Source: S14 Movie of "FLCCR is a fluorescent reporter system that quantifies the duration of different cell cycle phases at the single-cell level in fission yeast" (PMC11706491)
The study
The authors build a fission yeast (Schizosaccharomyces pombe) strain with four fluorescent markers to time cell cycle phases in single, unsynchronised cells, and use it to test what the MAP kinase Sty1 does in unstressed cells.

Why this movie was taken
It is the long-inhibition condition. The cells carry sty1-as, a version of Sty1 that is blocked by the drug 3-MB-PP1. They were treated with 10 µM drug overnight, and it stayed in the medium (EMM, 30°C) during filming. Companion movies show DMSO and wild-type controls. Magenta: mCherry-Pcn1 (nuclear, punctate during S phase) and mCherry-RitC (cell membrane). Cyan: Sid2-GFP (spindle pole body and division site). Green: SynCut3-mTagBFP2 (cytoplasmic in S and G2, nuclear in mitosis). Single merged panel; each frame is a maximum projection of a 3 µm confocal (Airyscan) stack, every 3 min for 10 h. The printed clock runs from 00:00 to 10:00 (hours:minutes). Scale bar 10 µm.

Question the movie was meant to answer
How do cells grow and go through their cell cycle when Sty1 has been inhibited for a long time, in phase timing and cell size?

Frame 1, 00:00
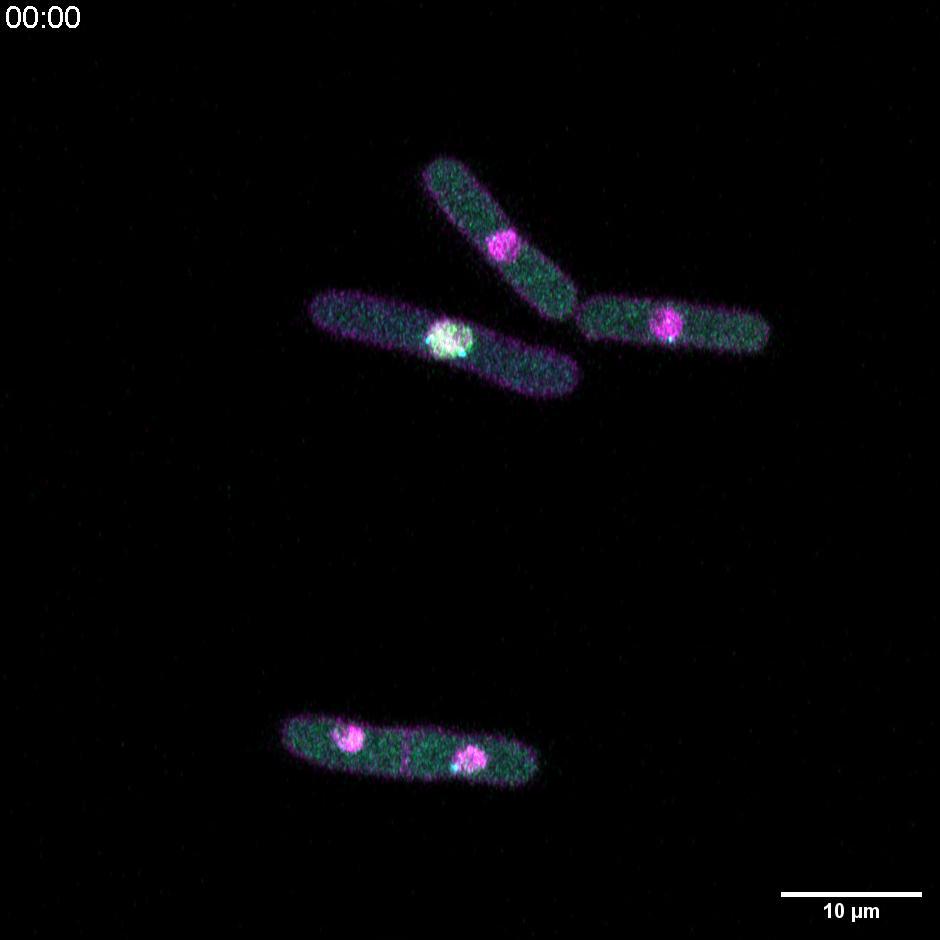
Each fission yeast cell grows at its tips as a rod of nearly constant width, and normally enters mitosis when the kinase Cdk1 is activated at a threshold size. Sty1, the stress-activated MAP kinase, is known from other work to help set mitotic timing by influencing Cdk1 regulation. Here it has been blocked overnight, so these cells should already be living in a long-inhibition state, and the movie tests which phases, and what division size, result.

The four markers place the cells at different stages. One cell is in early mitosis: it has imported SynCut3 into its nucleus, depleting the cytoplasm, and its duplicated spindle pole bodies, marked by Sid2, sit on opposite sides of a still undivided nucleus. It is about 20 µm long, against roughly 14 µm at division for typical wild type, which suggests late mitotic entry, though one cell without its control cannot prove it. The lowest cell, about 18 µm, has finished nuclear division; RitC marks membrane across its middle, and SynCut3 is cytoplasmic again. Its nuclei have uneven Pcn1, so they may be replicating, since S phase normally overlaps septation. The other two cells, 14–15 µm with a single nucleus and cytoplasmic SynCut3, are in interphase, probably G2.

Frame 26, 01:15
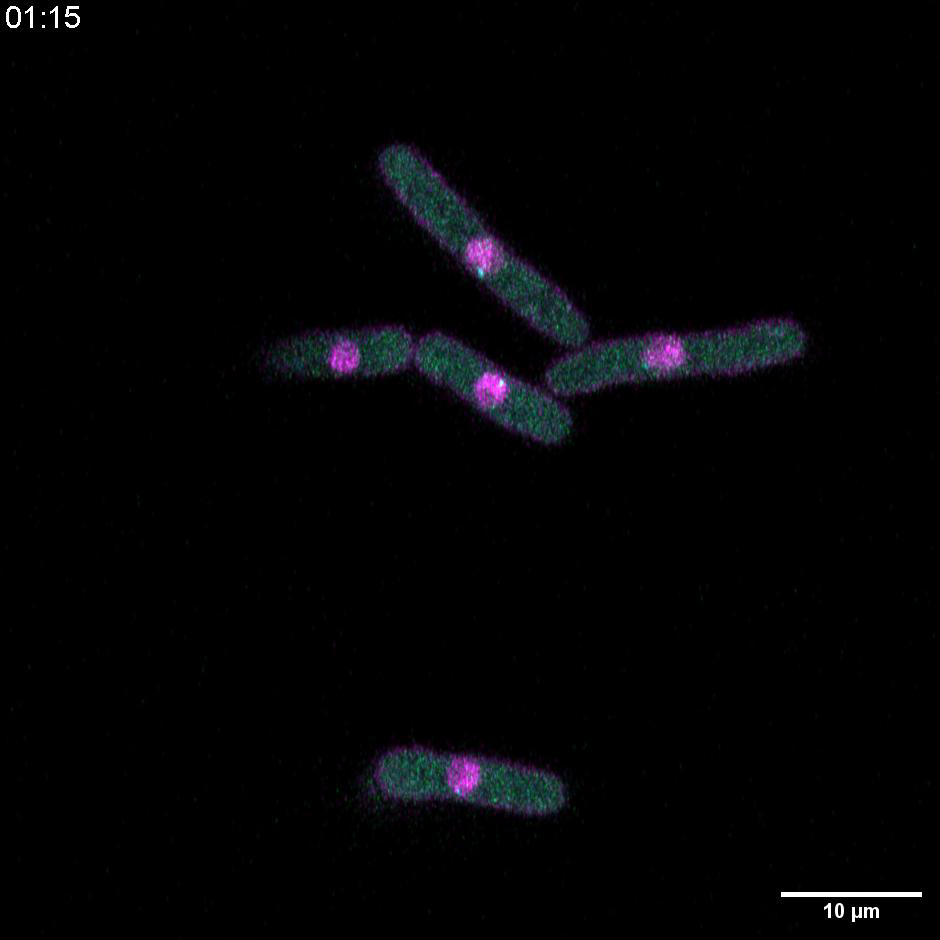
The mitotic cell finished division within about 50 minutes, so long Sty1 inhibition has not stalled mitotic exit here. By 00:12 it had separated its nuclei, with SynCut3 still nuclear; by 00:24 Sid2 spanned the division site while SynCut3 was leaving the nuclei, as expected when Cdk1 activity falls and the septation pathway acts. RitC then marked membrane across the middle, and by 00:51 the daughters had hinged apart. Patchy Pcn1 around then suggests they replicated DNA during septation.

The two interphase cells are more telling: they elongated from about 14–15 to 19 µm, yet each keeps one nucleus and cytoplasmic SynCut3. Growth continues while Cdk1 has probably not crossed its mitotic threshold, which strengthens the idea of late entry through a long G2, although controls are still needed.

The lowest pair also separated; one daughter left the imaged depth, while the other grew to roughly 13 µm.

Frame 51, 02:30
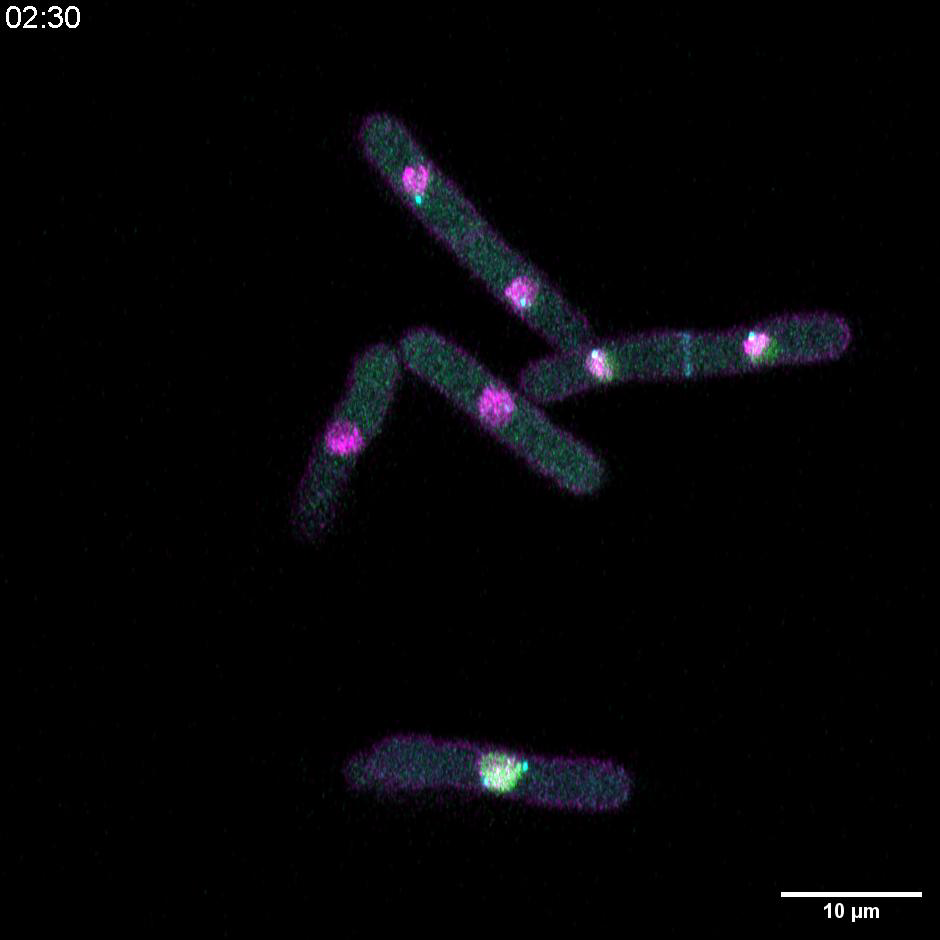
The two cells held in interphase have now crossed into mitosis and passed through it quickly, so long Sty1 inhibition here looks like a late-commitment state rather than a slow mitosis. SynCut3 began entering the upper cell's nucleus by about 01:39. Sid2-marked poles flanked an elongating nucleus at 01:54, and the daughter nuclei had parted by 01:57, some 18 minutes after import began. Sid2 reached the division site at 02:06 and had left by 02:30, with SynCut3 cytoplasmic again and RitC marking new membrane, consistent with falling Cdk1 activity and septation. Patchy Pcn1 suggests replication has begun.

Its neighbour follows about 18 minutes later, parting its nuclei by 02:15, and now has Sid2 across its middle. These cells are about 21–22 and 24 µm long, supporting large division size. A daughter of the first division has reached 17–18 µm, still with cytoplasmic SynCut3.

The lowest cell has just entered mitosis, importing SynCut3 between two spindle poles. It grew steadily from about 13 µm at 01:15 to about 18 µm now, so it too lengthened through interphase before committing.

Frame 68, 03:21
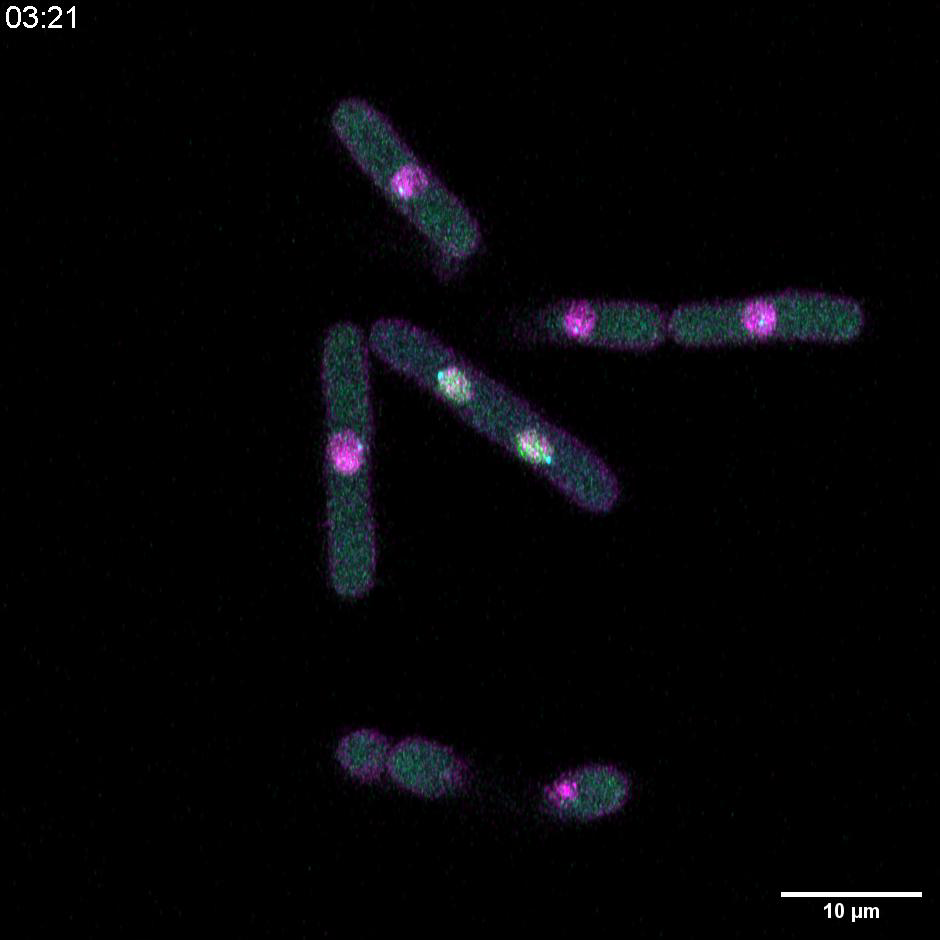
Long-inhibited cells keep cycling, and one has now run from mitosis to mitosis. The larger-looking daughter of the first division held SynCut3 in its cytoplasm while it grew from 17–18 to about 21 µm. It began nuclear import near 03:00–03:03, and by 03:21 Sid2-marked poles lead two separated nuclei that still hold SynCut3, so Cdk1 activity is probably still high. That is about 3 h 10 min since its mother's nuclei parted, most of it spent growing in interphase. Its sister, about 19 µm, remains in interphase, so commitment is not tightly synchronous even between siblings.

The other late dividers finished promptly: the upper daughters had hinged apart by 02:42 and their neighbours by 03:00, each about 45 minutes after nuclear separation, with the daughters measurable in full now near 14 µm.

The lowest cell passed from nuclear SynCut3 through a Sid2-marked division site to cytoplasmic SynCut3 within about 33 minutes, and its daughters hinged apart by 03:15 at a combined length of about 18–19 µm. They now appear tilted partly out of depth, so their short outlines are not real sizes.

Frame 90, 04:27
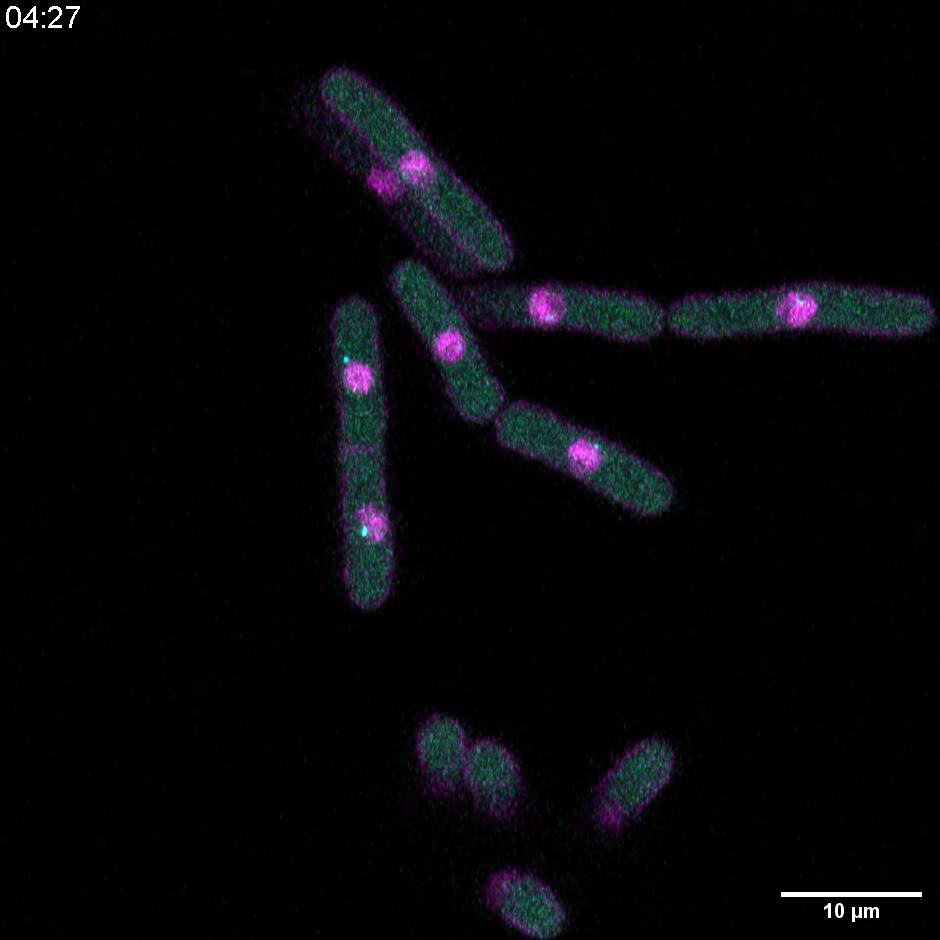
The sister cell has now committed to mitosis about 35 minutes after its sibling but at a similar length, roughly 21 µm. This fits a large size threshold still controlling entry with Sty1 inhibited, rather than loss of size control, though two cells are only suggestive. It held most SynCut3 in its cytoplasm at 03:33, had imported it by 03:42 and parted its nuclei by 03:54. Sid2 was at the division site by 04:06; now SynCut3 is cytoplasmic, RitC marks membrane across the middle and patchy Pcn1 suggests replication has begun.

The first sibling placed Sid2 at its division site by 03:30, while SynCut3 was still in its nuclei, and its daughters hinged apart by 03:57–04:00, about 36–39 minutes after its nuclei parted. They have grown to 13–15 µm.

The two fully visible daughters of the other late dividers reached about 19 µm, each with one nucleus and cytoplasmic SynCut3, so the long interphase recurs in the next generation. A cell beside the upper one, probably its sister, and another lowest-group cell came into view; no new division was seen there.

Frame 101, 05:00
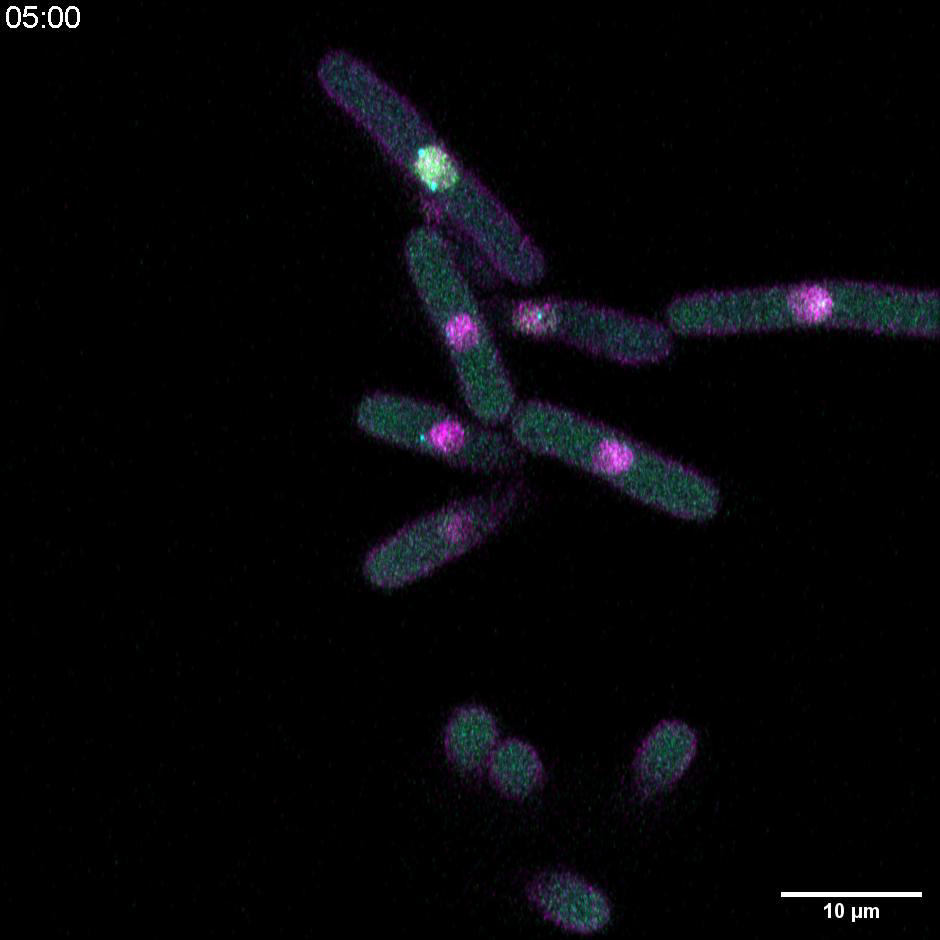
The daughters of the late dividers are now committing to mitosis in their turn, so delayed, large-size entry repeats in a second generation with Sty1 still inhibited. The upper cell grew from about 18–19 to 22 µm with SynCut3 in its cytoplasm, then imported it from around 04:48. By 05:00 it has a depleted cytoplasm and two Sid2-marked poles flanking one nucleus, as expected when Cdk1 is activated. Import therefore began about 2 h 50 min after its mother's nuclei parted, again mostly interphase growth.

One of the horizontal sisters also imported SynCut3 by 04:54, but its far end lies out of depth, so neither its length nor nuclear separation can be judged. Its sister, longer than 19 µm and leaving the field, remains in interphase.

The most recent dividers split abruptly between 04:33 and 04:39, probably when septum digestion released wall tension. Their older cousins have grown to 15–16 µm, still in interphase. The lowest cells, seen nearly end-on, show no new division.

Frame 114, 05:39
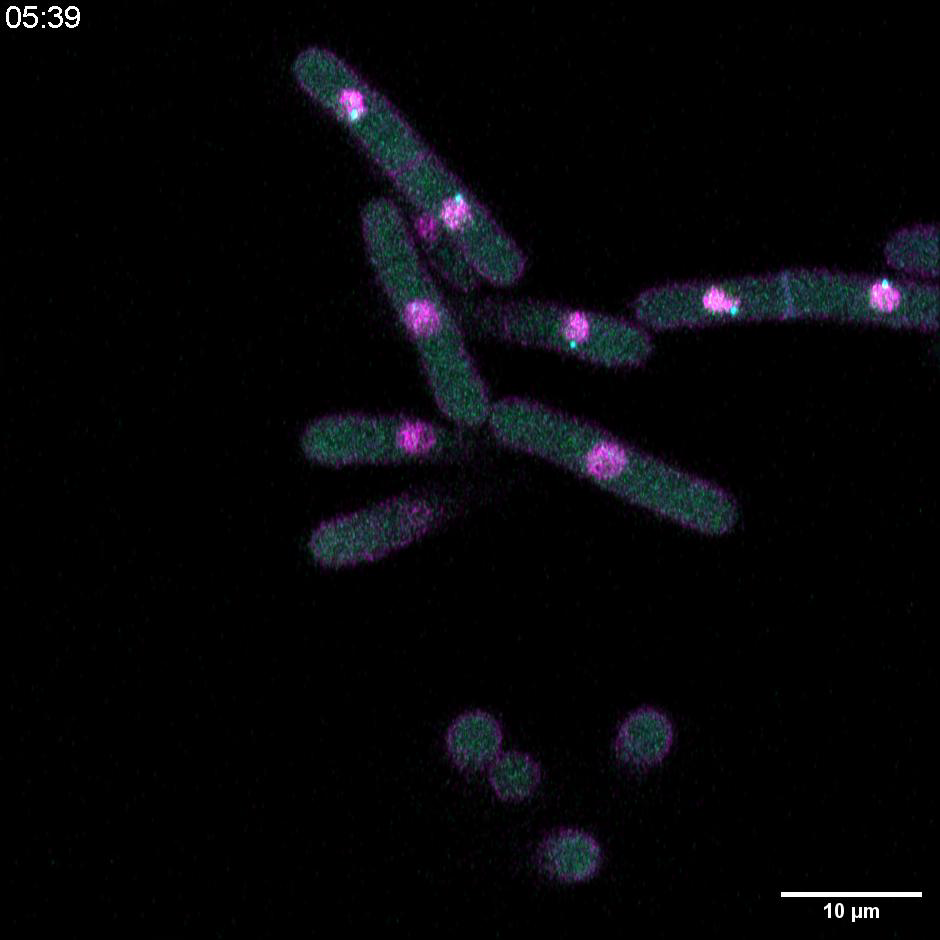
The division programme has run through its late-mitotic steps in three cells, again quickly once they committed. The upper cell stretched its SynCut3-filled nucleus between its spindle poles at 05:06 and had parted the daughter nuclei by 05:09. Sid2 reached the division site by 05:18 while SynCut3 was still nuclear. By 05:39 SynCut3 is cytoplasmic, RitC marks the new membrane and Sid2 remains mainly at the poles. Patchy Pcn1 suggests replication has started.

The partly hidden horizontal sister showed Sid2 across its division site by 05:18, so its nuclei had already parted out of depth. The other horizontal sister imported SynCut3 by 05:09, separated its nuclei by 05:24 and is now septating, only about 15 minutes behind. Its visible part alone exceeds 21 µm, supporting large-size entry.

The upper cell stayed near 22–23 µm through mitosis, while two interphase cousins grew from about 15–16 to 17–19 µm. This fits the growth pause known in fission yeast mitosis, and would mean the extra length is gained before commitment.

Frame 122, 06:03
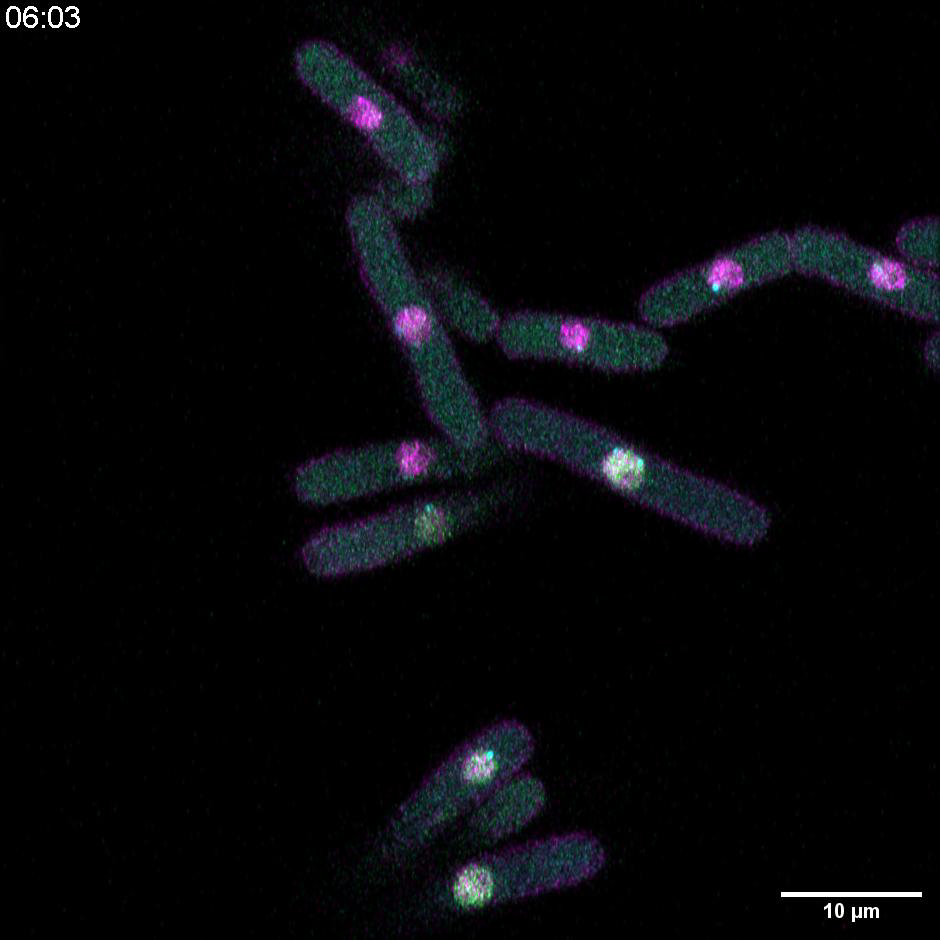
Another set of Sty1-inhibited cells has reached the mitotic switch, and the best-measured one again commits only at large size. The older cousin on the right grew from about 19–20 to 21–22 µm with SynCut3 mostly cytoplasmic, then imported it from about 05:57. By 06:03 its cytoplasm is depleted and two Sid2-marked poles sit close together on one nucleus, consistent with early spindle assembly after Cdk1 activation. Its neighbouring cousin, near 20 µm, remains in interphase.

Two of the lowest cells already held SynCut3 in their nuclei as they tipped into view within about 3 minutes of each other. Their import was hidden out of depth, so the single nucleus visible in each could belong to early mitosis or to one half of a cell whose nuclei have parted. A tilted cell to the left is probably entering too, but none of the three can be measured.

The last dividers have finished: the upper daughters hinged apart by 05:48–05:51, and the horizontal pair between 06:00 and 06:03. Both took about 39 minutes from nuclear separation, so late division is quick and reproducible, and the extra length still points to the preceding interphase.

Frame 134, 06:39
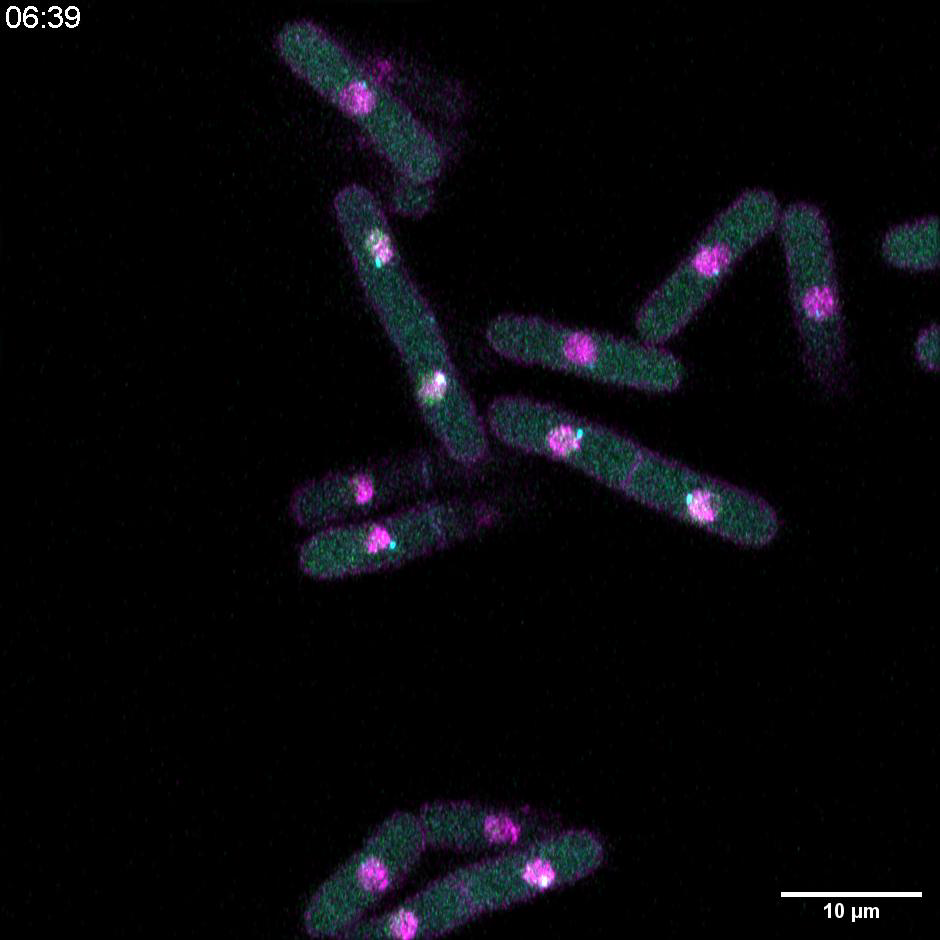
The neighbouring sister on the left has now followed the right-hand one into mitosis, at about 20 µm, and its length at entry again supports a large size threshold. It held SynCut3 in its cytoplasm until about 06:12, had filled its nucleus by 06:21 and was parting its daughter nuclei by 06:27, roughly 12 minutes behind its sister. Each parted its nuclei about three hours after their mother did. SynCut3 is now returning to its cytoplasm, consistent with falling Cdk1 activity.

The right-hand cell parted its nuclei by 06:15, placed Sid2 at its division site by 06:21 and now has RitC across its middle. It stayed near 22 µm, while newborn interphase cells gained about 2 µm, supporting a mitotic growth pause.

Both tilted cells on the left also divided their nuclei and are septating. In the lowest group, one cell had Sid2 at its division site by 06:09, so it was already late in mitosis when it tipped into view, and has hinged apart by 06:39. The other parted its nuclei by 06:15 and is septating.

